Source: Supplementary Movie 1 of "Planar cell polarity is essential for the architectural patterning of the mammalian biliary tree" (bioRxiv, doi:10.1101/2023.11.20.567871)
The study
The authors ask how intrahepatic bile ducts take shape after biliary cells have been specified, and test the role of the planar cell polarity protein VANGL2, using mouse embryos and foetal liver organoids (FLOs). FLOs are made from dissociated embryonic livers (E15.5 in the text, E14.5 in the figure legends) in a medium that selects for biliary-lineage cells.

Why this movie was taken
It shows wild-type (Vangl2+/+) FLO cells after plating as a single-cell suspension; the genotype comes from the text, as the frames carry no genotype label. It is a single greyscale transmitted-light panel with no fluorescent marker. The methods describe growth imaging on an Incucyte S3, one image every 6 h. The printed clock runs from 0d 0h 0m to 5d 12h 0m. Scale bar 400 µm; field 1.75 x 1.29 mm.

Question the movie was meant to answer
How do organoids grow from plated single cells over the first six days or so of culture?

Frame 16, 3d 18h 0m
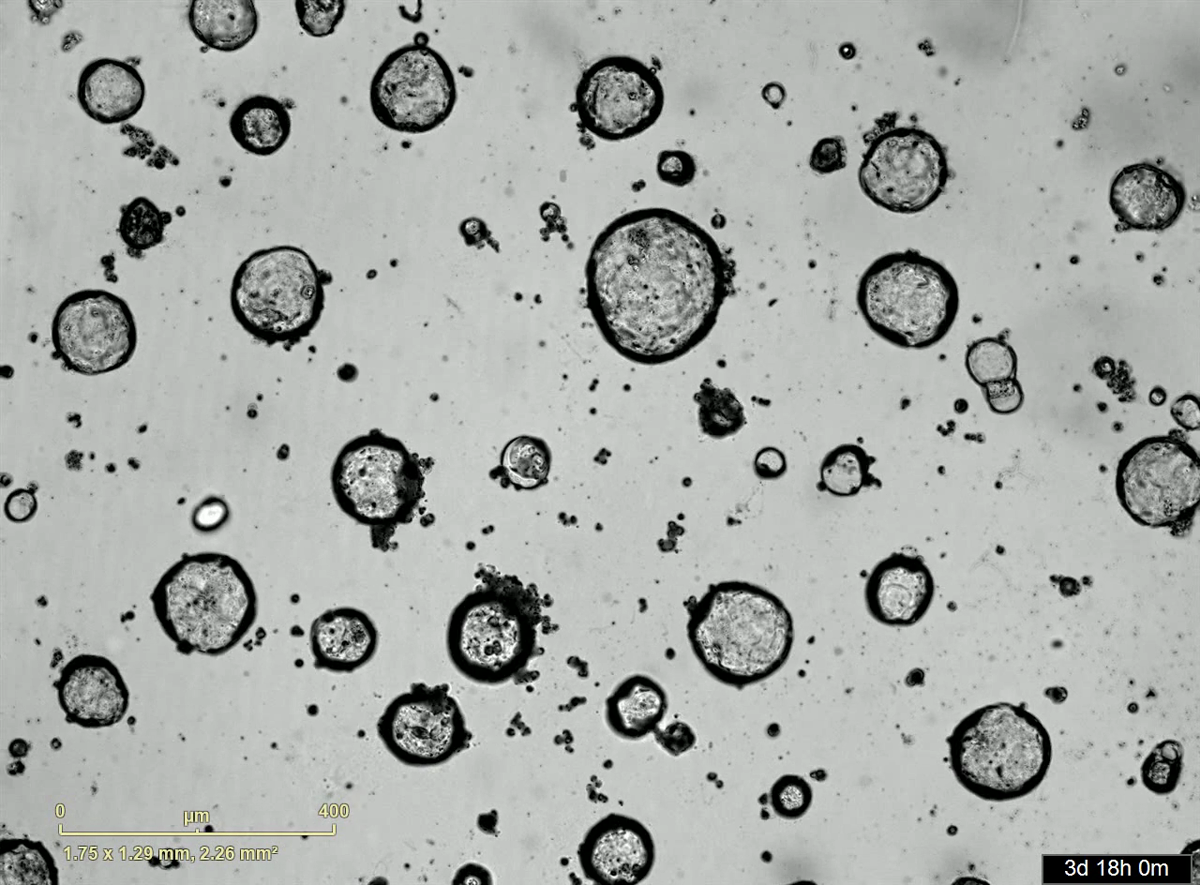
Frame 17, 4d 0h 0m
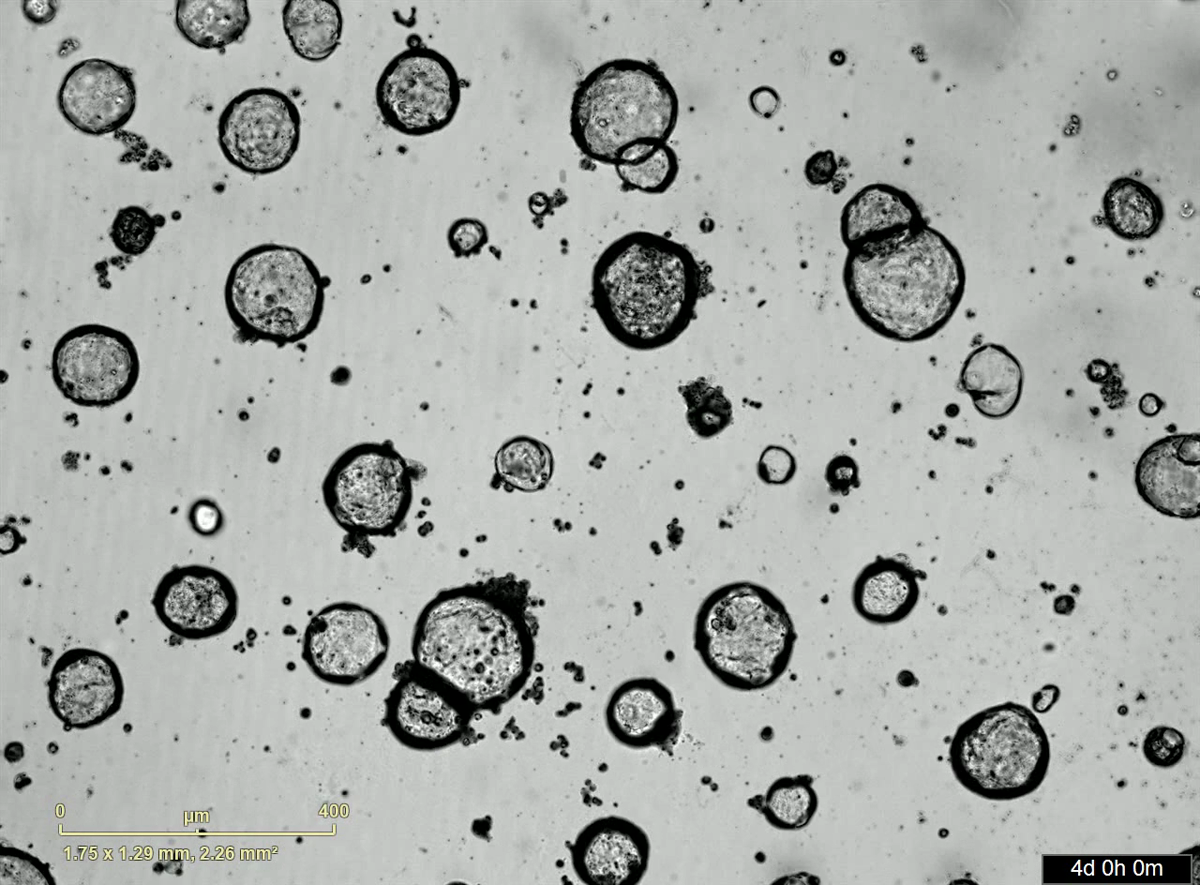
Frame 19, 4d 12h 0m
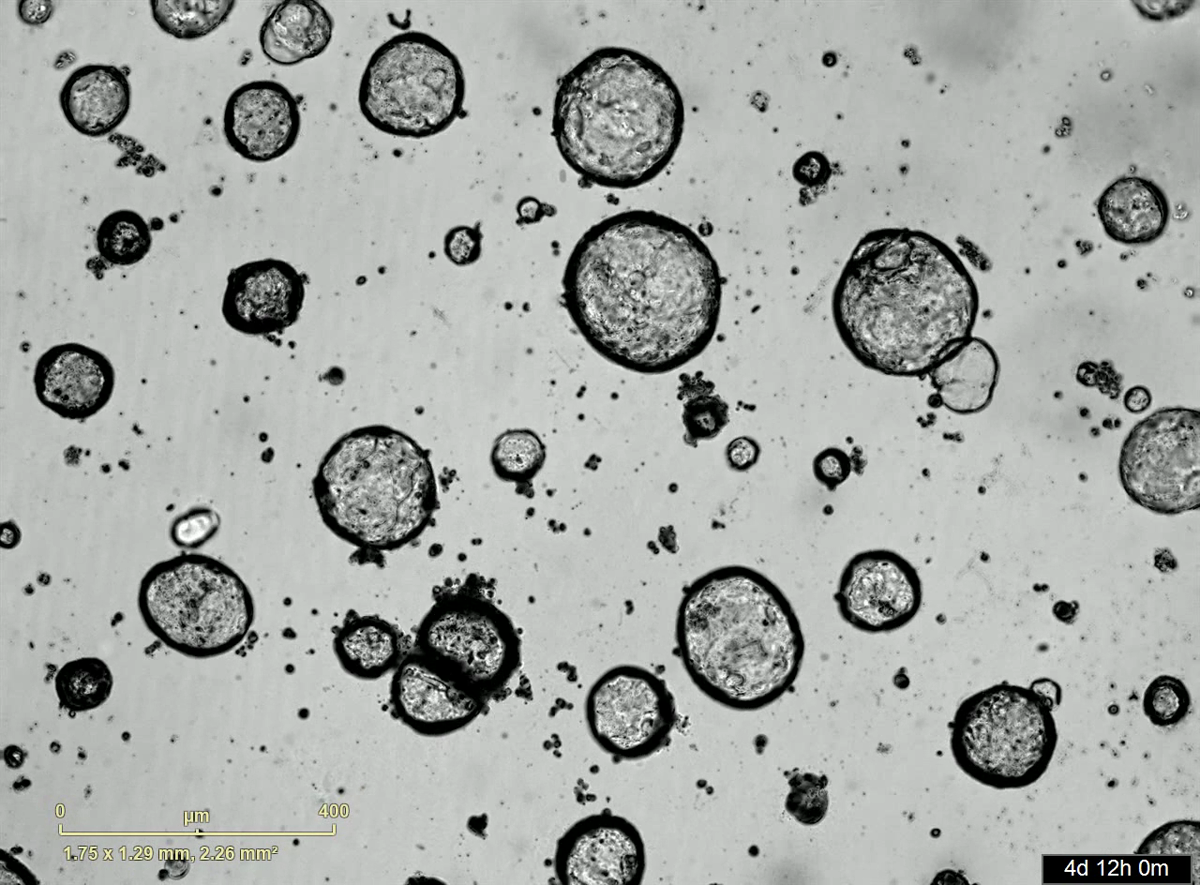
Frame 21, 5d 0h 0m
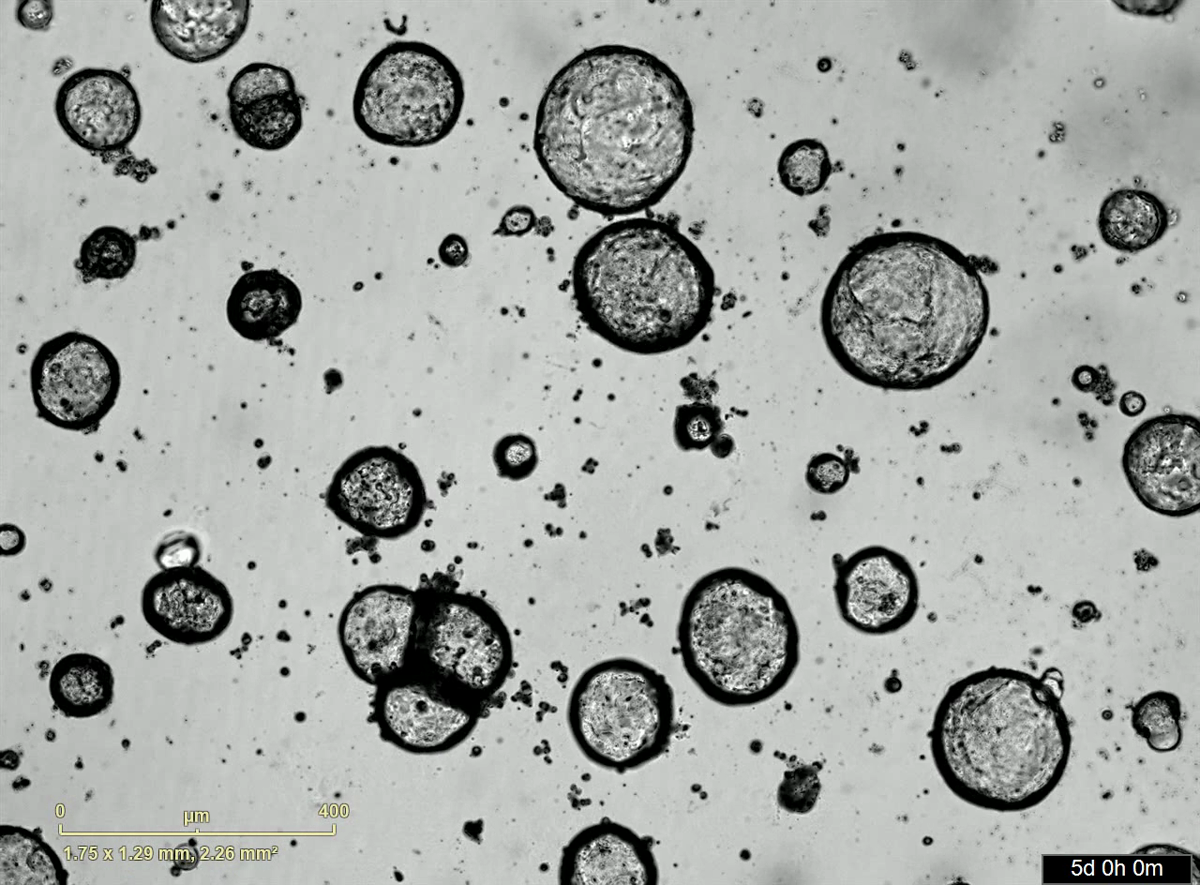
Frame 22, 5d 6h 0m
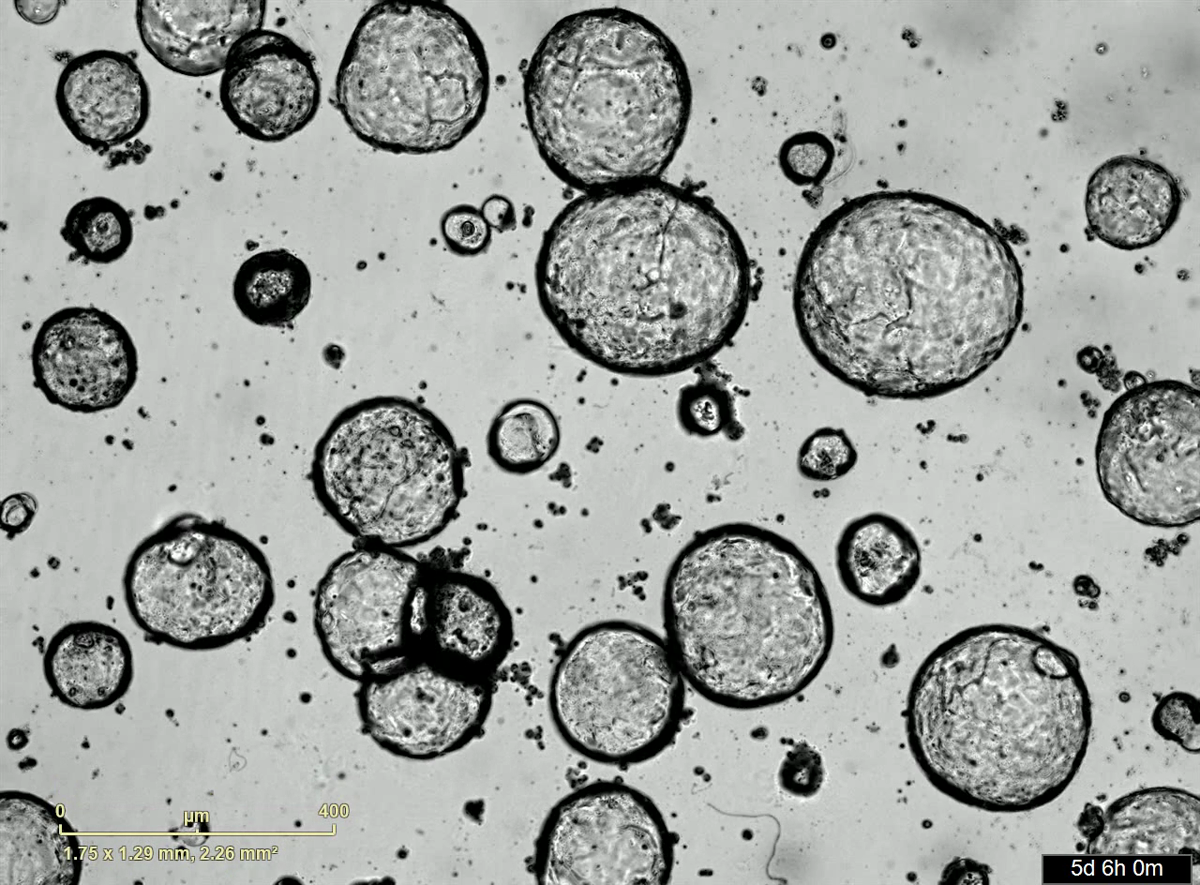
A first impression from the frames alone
Separate cysts draw together into a compact, foam-like triple contact while surrounding cells stay put. At 3d 18h the three cysts are distinct, with the left and right members' centres roughly 200 µm apart. By 5d 0h those centres are roughly 100 µm apart, and the three walls meet in a Y-shaped junction like that of soap bubbles. Isolated cells nearby keep almost the same pattern, so stage drift or whole-gel flow does not explain it. Swelling alone should push centres apart, not bring them together. Inference: after contact, adhesion, wall tension or contraction of intervening cells or matrix pulls cysts together. Such attraction could be an unrecognised step before fusion and could help separate biliary lumens meet. The dense cell mass at the junction is a candidate puller.

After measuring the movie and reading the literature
Three bile-duct cysts start gathering before they touch
In this culture of mouse foetal bile-duct cells, three hollow cysts gather into a tight cluster, and all three pairs begin to close before their outlines meet, but images taken 6 h apart cannot tell whether they crawl, are pulled, or swell, stick and shrink back together.

What moves these cysts is untested here: one movie, one focal plane, one image per 6 h, no mutant, inhibitor or beads.

What is seen is a real gathering. Three fluid-filled cysts of foetal bile-duct cells come together between 3d 12h and 4d 18h. Left and right centres close from 226 to 119 µm, right and bottom from 217 to 84 µm, and the three meet in a Y-shaped contact. Small cells around them do not follow: mean inward motion -0.3 ± 0.7 µm per 6 h over 53 steps, in a test that recovered an artificial 8 µm pull. Stage drift is not the cause.

The first reader proposed that cysts are pulled together after contact. That is only part of it. All 3 trio pairs were approaching before their outlines met, by 75 of 107, 48 of 133 and 48 of 48 µm. Some of this came after a small cell clump began to bridge the left gap. A further 28 µm for right and bottom came after contact, while the large right cyst collapsed. Once gathered, the cysts re-swelled and their centres moved apart.

Other pairs point partly the other way. Four of 4 measured by hand closed by 47-105 µm within the single step in which they met. Traced back, 4 of 6 pairs had barely approached in the step before. A cyst could swell, touch, stick and shrink back inside 6 h, so a contact-driven pull remains a serious rival.

Attraction at a distance is not established. Free cysts show no bias toward their nearest neighbour, although that test loses pairs that merge. Outside the trio there were 7 meetings against 1.4 expected from isotropic movement, but a tenth or a fifth of very fast steps would weaken or remove the excess, and the widest gaps late in the movie gave 0 meetings of 82 pairs.

The paper states that organoids come together and fuse, but its organoid figures plot no paths or distances. Chicken gut organoids moving toward one another, sticking and fusing, including three into one, are already reported, as are migration, fusion and inflate-collapse cycles in pancreas and bile-duct cancer organoids. This is a biliary case of known behaviour. What is added is the order of events in one trio. Imaging every 15-30 min with depth and beads, with and without Y-27632 and in Vangl2 mutants, would separate crawling, pulling and the swell-and-collapse route.

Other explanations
(a) Contact-driven pull, including a swell-touch-collapse ratchet hidden between frames, or tethering by bridging cells: about 25%, raised after a check. For: 4 of 6 other pairs barely approach and then jump by tens of µm within the interval of meeting; right-bottom closes 28 µm more after contact while the right cyst collapses; the left cyst moves about 30 µm as a bridge appears. Against: 3 of 3 trio pairs were already approaching; after meeting, the trio re-expands; the listed FLO medium contains the ROCK inhibitor Y-27632, though its use in this assay is inferred. Purely post-contact contraction, as first written, cannot explain the whole trio approach.
(b) Directed attraction at a distance: about 15%. For: frames 8-20, gaps 30-110 µm, 7 meetings outside the trio against 1.4 expected. Against: with 10% very fast steps 3.4 expected, P=0.05; 20%, 5.3, P=0.28; 3.8% of tracked free steps exceed 45 µm. Gaps 60-110 µm in frames 15-22: 0 meetings of 82 pairs, 0.5 expected; gaps 10-30 µm: 3 of 10 against 3.4 expected. No bias in free steps. No pull on small cells near the trio.
(c) Sliding at different depths or settling on a cushion: about 10%; single plane, not excluded. Small cells may lie on another layer, so flow of the cyst layer alone is not excluded either.
(d) Stage drift or whole-field flow: excluded for the landmark layer.

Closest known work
Nearest: PMC6514079 (opened). Chicken gut organoids in Matrigel: about one in ten migrates at 10-20 µm/h; organoids 'moving towards one another' fuse, including three into one; with Y-27632 migration persists, fusion is blocked and small organoids stay strongly attached. Same: approach, sticking, three-way joining. Left as new: mouse foetal biliary cysts, distances by phase, and the coincidence of tightening with collapse of one cyst.
PMC7903752 (opened): pancreas and cholangiocarcinoma organoids; cluster migration, frequent fusion, inflate-collapse cycles of 30 min-2 h. Same components; no link from collapse to approach in the passages read.
PMC4607978 (opened): PC3 clusters aggregate more than random, explained by a diffusible attractant. Differs: cancer clusters.
PMC12238380 (opened): lumen fusion after contact by pressure or cell motion. Differs: not approach through gel.
PMC10189430 (not opened, title and abstract): spheroid fusion depends on gel stress relaxation.

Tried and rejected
My first draft said most travelling happens before contact in general. Re-checking narrowed it: true for left-right and left-bottom by outline, not for right-bottom counted from frame 15, and 4 of 6 other pairs show little earlier approach. Whole-frame correlation for drift was replaced by small-cell landmarks. Automatic splitting failed on the trio. The pair comparison in a check (trio -133 µm, free-pair minimum -76 µm, n=44) is not used, because merging pairs drop out. The first gel-pull test could not detect large pulls and was redone with a positive control. Meetings in a check included the trio and frames 21-22 with a growth jump; a check leaves both out.

